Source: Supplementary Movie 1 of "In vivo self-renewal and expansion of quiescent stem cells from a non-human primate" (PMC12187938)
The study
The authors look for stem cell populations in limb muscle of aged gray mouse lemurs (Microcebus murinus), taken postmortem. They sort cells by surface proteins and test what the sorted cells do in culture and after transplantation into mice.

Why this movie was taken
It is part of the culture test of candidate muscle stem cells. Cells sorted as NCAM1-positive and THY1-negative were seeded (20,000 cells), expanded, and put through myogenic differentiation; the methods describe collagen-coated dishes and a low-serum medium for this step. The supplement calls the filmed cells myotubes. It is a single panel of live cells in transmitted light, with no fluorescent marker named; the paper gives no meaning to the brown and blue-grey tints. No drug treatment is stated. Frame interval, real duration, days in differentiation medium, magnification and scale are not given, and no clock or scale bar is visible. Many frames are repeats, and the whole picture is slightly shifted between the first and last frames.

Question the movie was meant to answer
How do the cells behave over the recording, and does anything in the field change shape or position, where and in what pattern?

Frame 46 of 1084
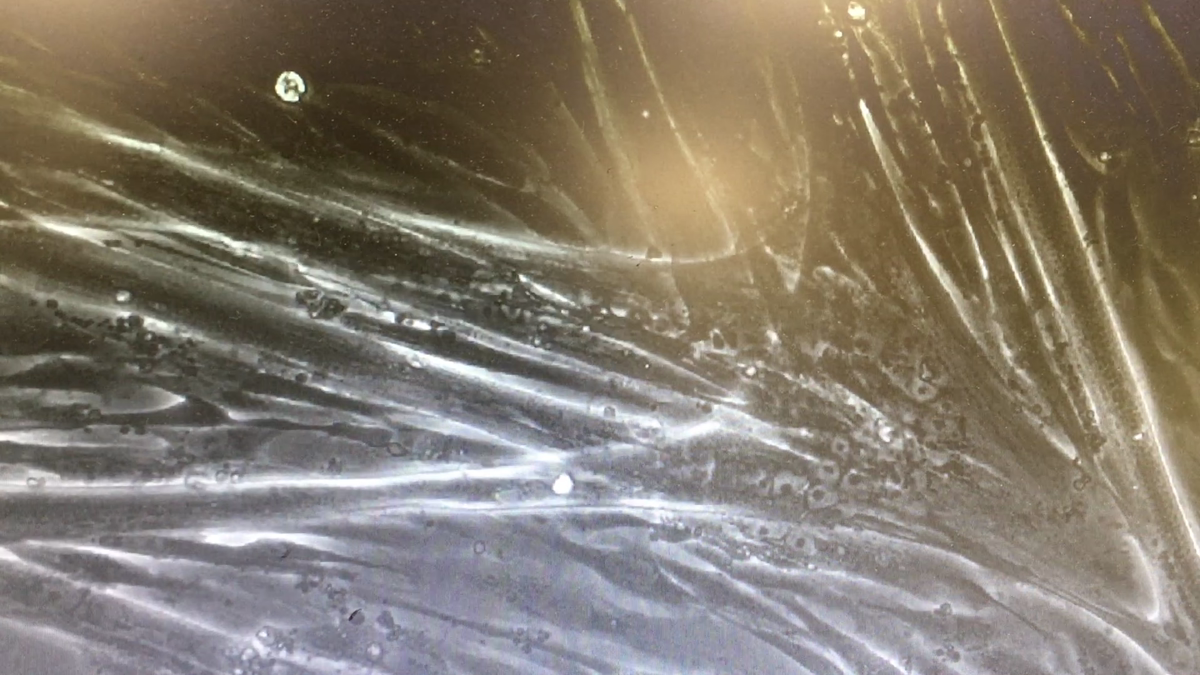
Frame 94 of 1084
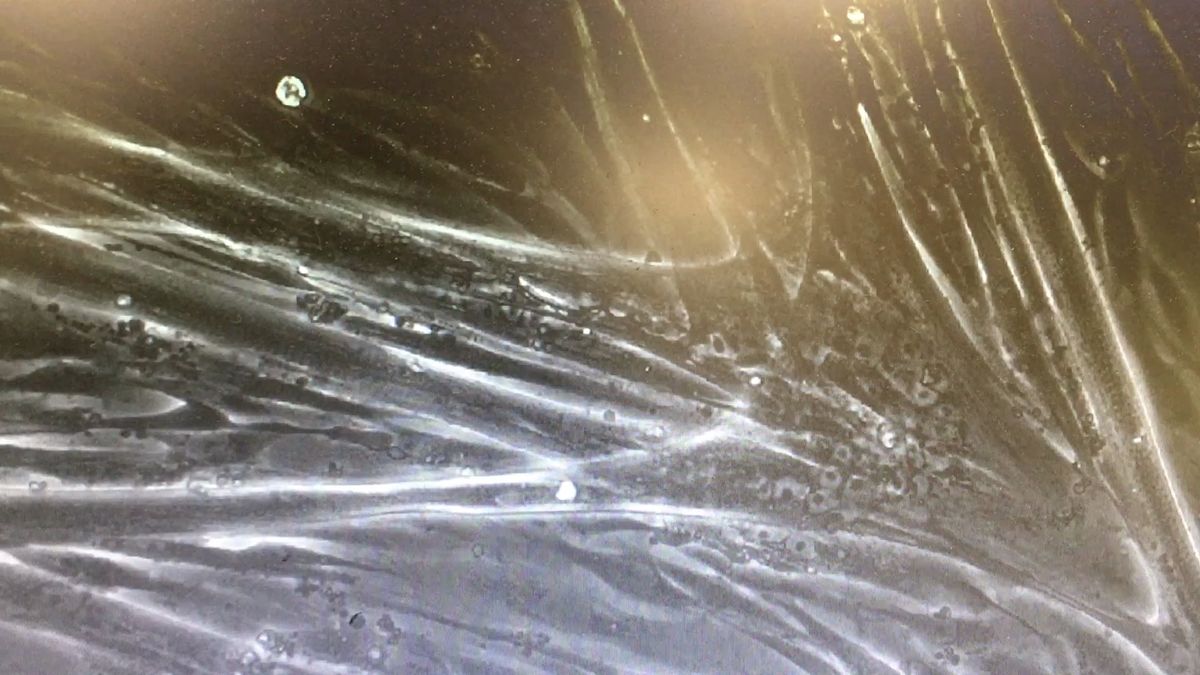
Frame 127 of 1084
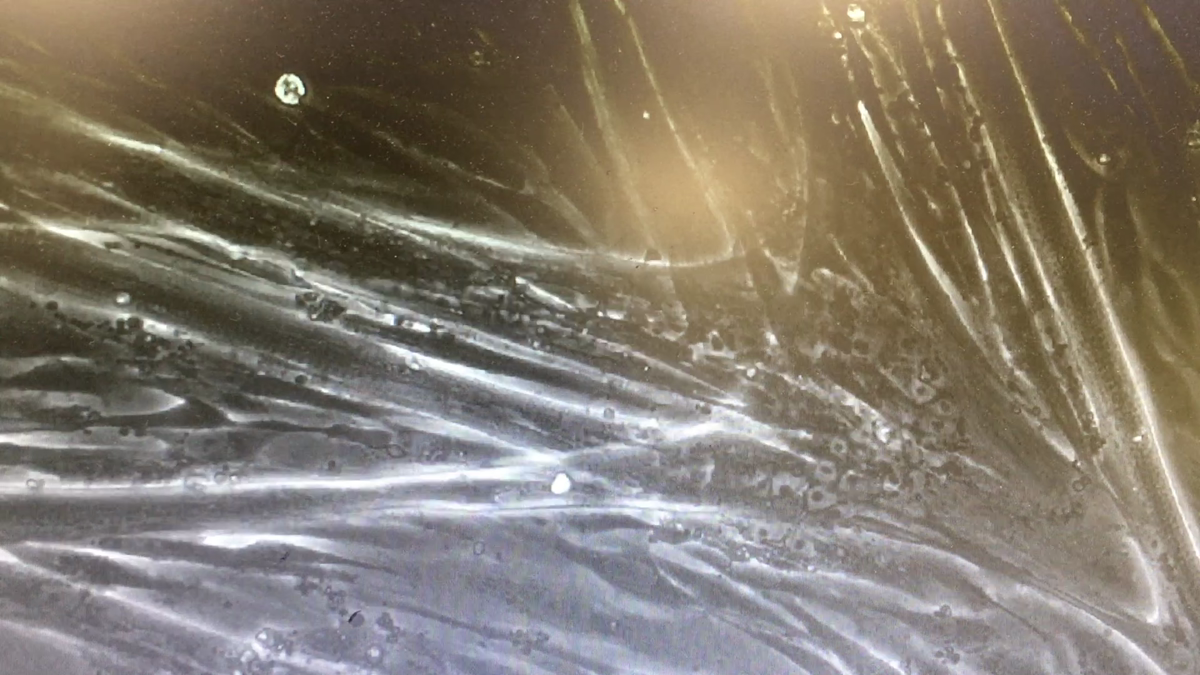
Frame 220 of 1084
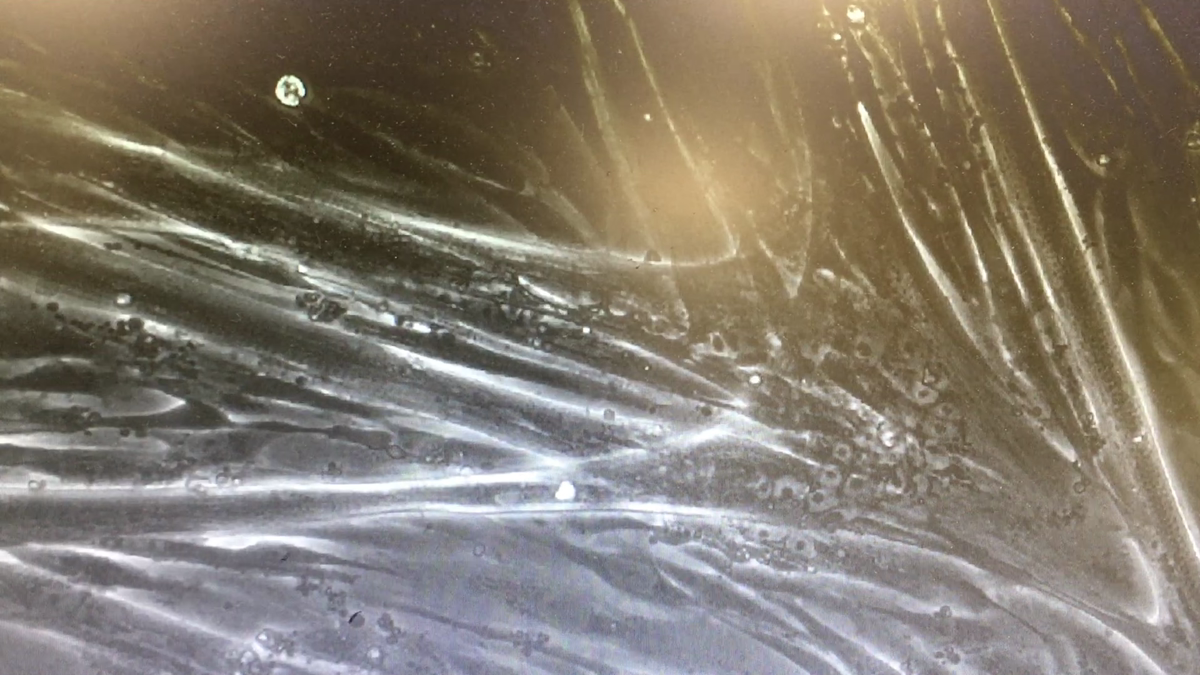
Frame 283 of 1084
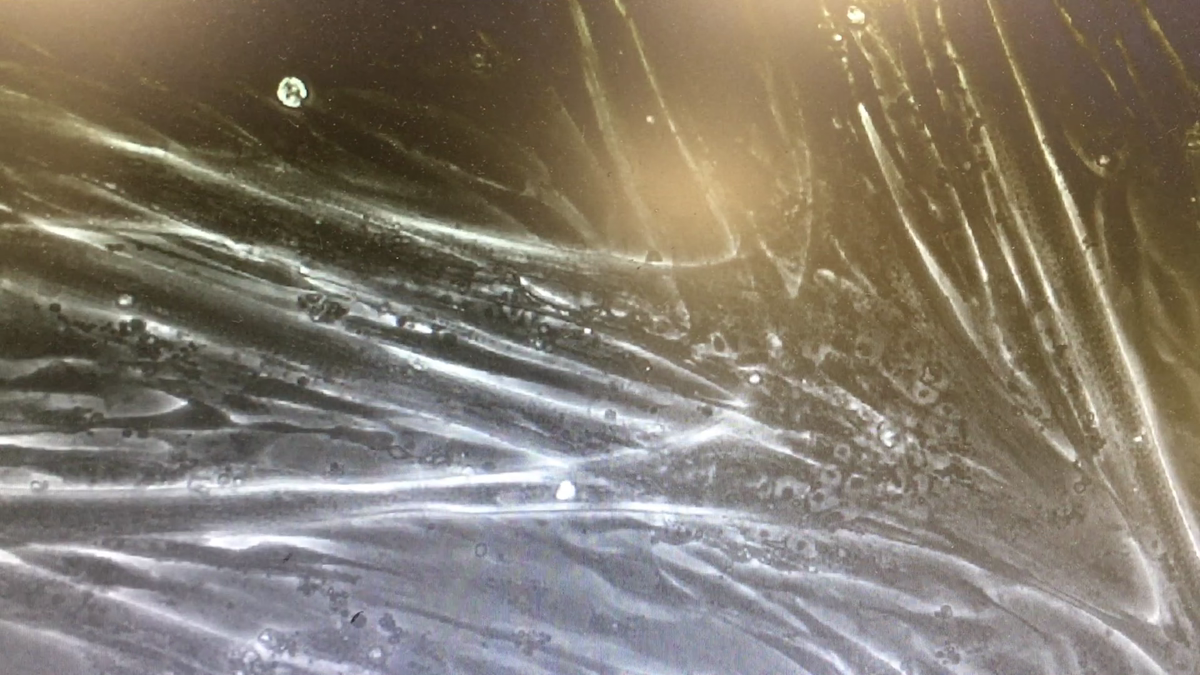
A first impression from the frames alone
Two separated limbs twitch together while the tubes between them stay still. Seen: in each pull the upper tubes and the junction limb are displaced inward together, while the round body on a middle tube just above the junction keeps its place (compare frames 124 and 127, 376 and 379, 743 and 774). Established: excitation spreads through a continuous membrane or coupled cells, and neighbouring cultured myotubes can fire nearly synchronously. Inference: the two limbs may be branches of one syncytium joined at the granular region, so activity skips adjacent but unfused tubes. Alternatively, the middle tubes fire but are anchored too firmly to shorten, or only one limb is active and drags the other.

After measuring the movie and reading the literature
Two muscle-tube arms move together, middle stays still
In one dish of mouse lemur muscle cells, two arms of a V move inward together in all eleven twitches while the tubes between them stay still, but the movie cannot show whether both arms contract or one pulls the other.

Cultured skeletal myotubes, made by fusion of muscle stem cells, often twitch without nerves. This movie was published only to show that lemur stem cells make contracting myotubes. The first reader saw two separated limbs pull together while the tubes between them stayed still.

What cannot be decided comes first. No dye, stain or calcium signal exists for this field, so membrane continuity and electrical activity are untested. The one mechanical test of whether both limbs contract came out against me. Early strain values suggested shortening in each limb, but finer points gave impossible local jumps and almost no strain elsewhere. A check of the matches showed why: the large sideways shifts of 11 to 18 px are moving crossings of bright edges, or matches that slide along a line. I have withdrawn that argument, and one limb towing the other is a live rival.

The observation itself holds. In 11 of 11 twitches the two limbs move in the same sampled interval, with zero best lag in every twitch and no unpaired step. Features with good texture give trustworthy displacements: about 7 px for a bright body beside the lower limb, 5 px for the granular sheet, 6 px for the upper limb. The middle tubes move less than 1 px in 11 of 11 twitches at four sites and 10 of 11 at a fifth, like the static control; injected shifts are recovered. The round body is nearly but not perfectly still: it shifts 0.35 px upward, beyond sham in 8 of 11. The lower limb relaxed later in 3 of 11, and the amplitude ratio varied from 1.0 to 1.46, which sits less well with a single unit.

The word 'separated' needs correcting. The flow maps show one connected V: both limbs run into a sheet that moves too and contains ring-shaped bodies resembling nuclei. The quiet tubes lie in the crotch, so activity need not skip them.

My best reading is a single branched or partly fused unit, about 50%, with towing at about 30% and coupled separate tubes at about 15%. Silent tension in the middle tubes is not excluded.

The source paper's Fig. 1 and Supplementary Fig. 1 show stills only. The mechanism is already in print for rat myotubes (PMC5095645), with related mouse networks (PMC6190753). What is left is a careful motion map of one field, of modest interest. Dye filling of one limb with calcium imaging of the wedge would settle it.

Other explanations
(1) One contracting part tows the rest (one limb, or the sheet): about 30%. The robust displacements (upper limb down and slightly left, lower limb up, sheet left) fit this too, and the strain test that seemed to exclude it failed. Zero lag does not exclude it, because a pull is passed on within one sampled interval.
(2) Separate myotubes linked by gap junctions and firing together: about 15%; same pixels.
(3) Independent myotubes firing together by chance: under 2%, 11 of 11 paired, none unpaired.
(4) Middle tubes fire but are held too firmly to shorten: can be added to any of the above; silent tension is not tested, perhaps 20%.
(5) Camera sway, focus or repeated frames: under 2%; twitches are local, in different directions in the two limbs, and absent from static regions and wedge.

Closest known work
Nearest: PMC5095645 (opened by passages), rat primary myotubes: near-synchronous potentials attributed to one myotube or to coupled, incompletely fused ones, with discussion of branched myotubes and their contraction. Same: synchrony through branching or partial fusion. Differs: electrodes, rat, no motion map. PMC6190753 (opened by passages), mouse myotubes: synchronised networks with areas without spikes; electrical, larger scale. PMC4574010 (opened by passages): pig myotube contraction movies; passages seen do not address pairing. PMC10427763 (opened by passages): image velocimetry of light-driven myotubes; method only. What is left as new: a motion map, in one mouse lemur field, of two paired limbs around a still wedge.

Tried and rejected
Local strain as proof that both limbs contract: computed, failed with finer points, cause found (best match along the line is poorly fixed, eigenvalue ratio 0.03 to 0.1 at several limb points, and bright crossings shift), withdrawn. The upper limb's left end 'moving toward the sheet' is withdrawn for the same reason: at x=60 any dx from 0 to 24 fits almost equally well. Dense flow for the round body replaced by template tracking. +/-16 px search clipped, widened. Limb lead: half-height lags in 4 of 11, but step-wise lag zero in 11 of 11. Independent twitches elsewhere: a few outlier frames in five grid cells at the top-left corner and bottom edge of the picture, not followed up. Ten literature searches, nothing closer.

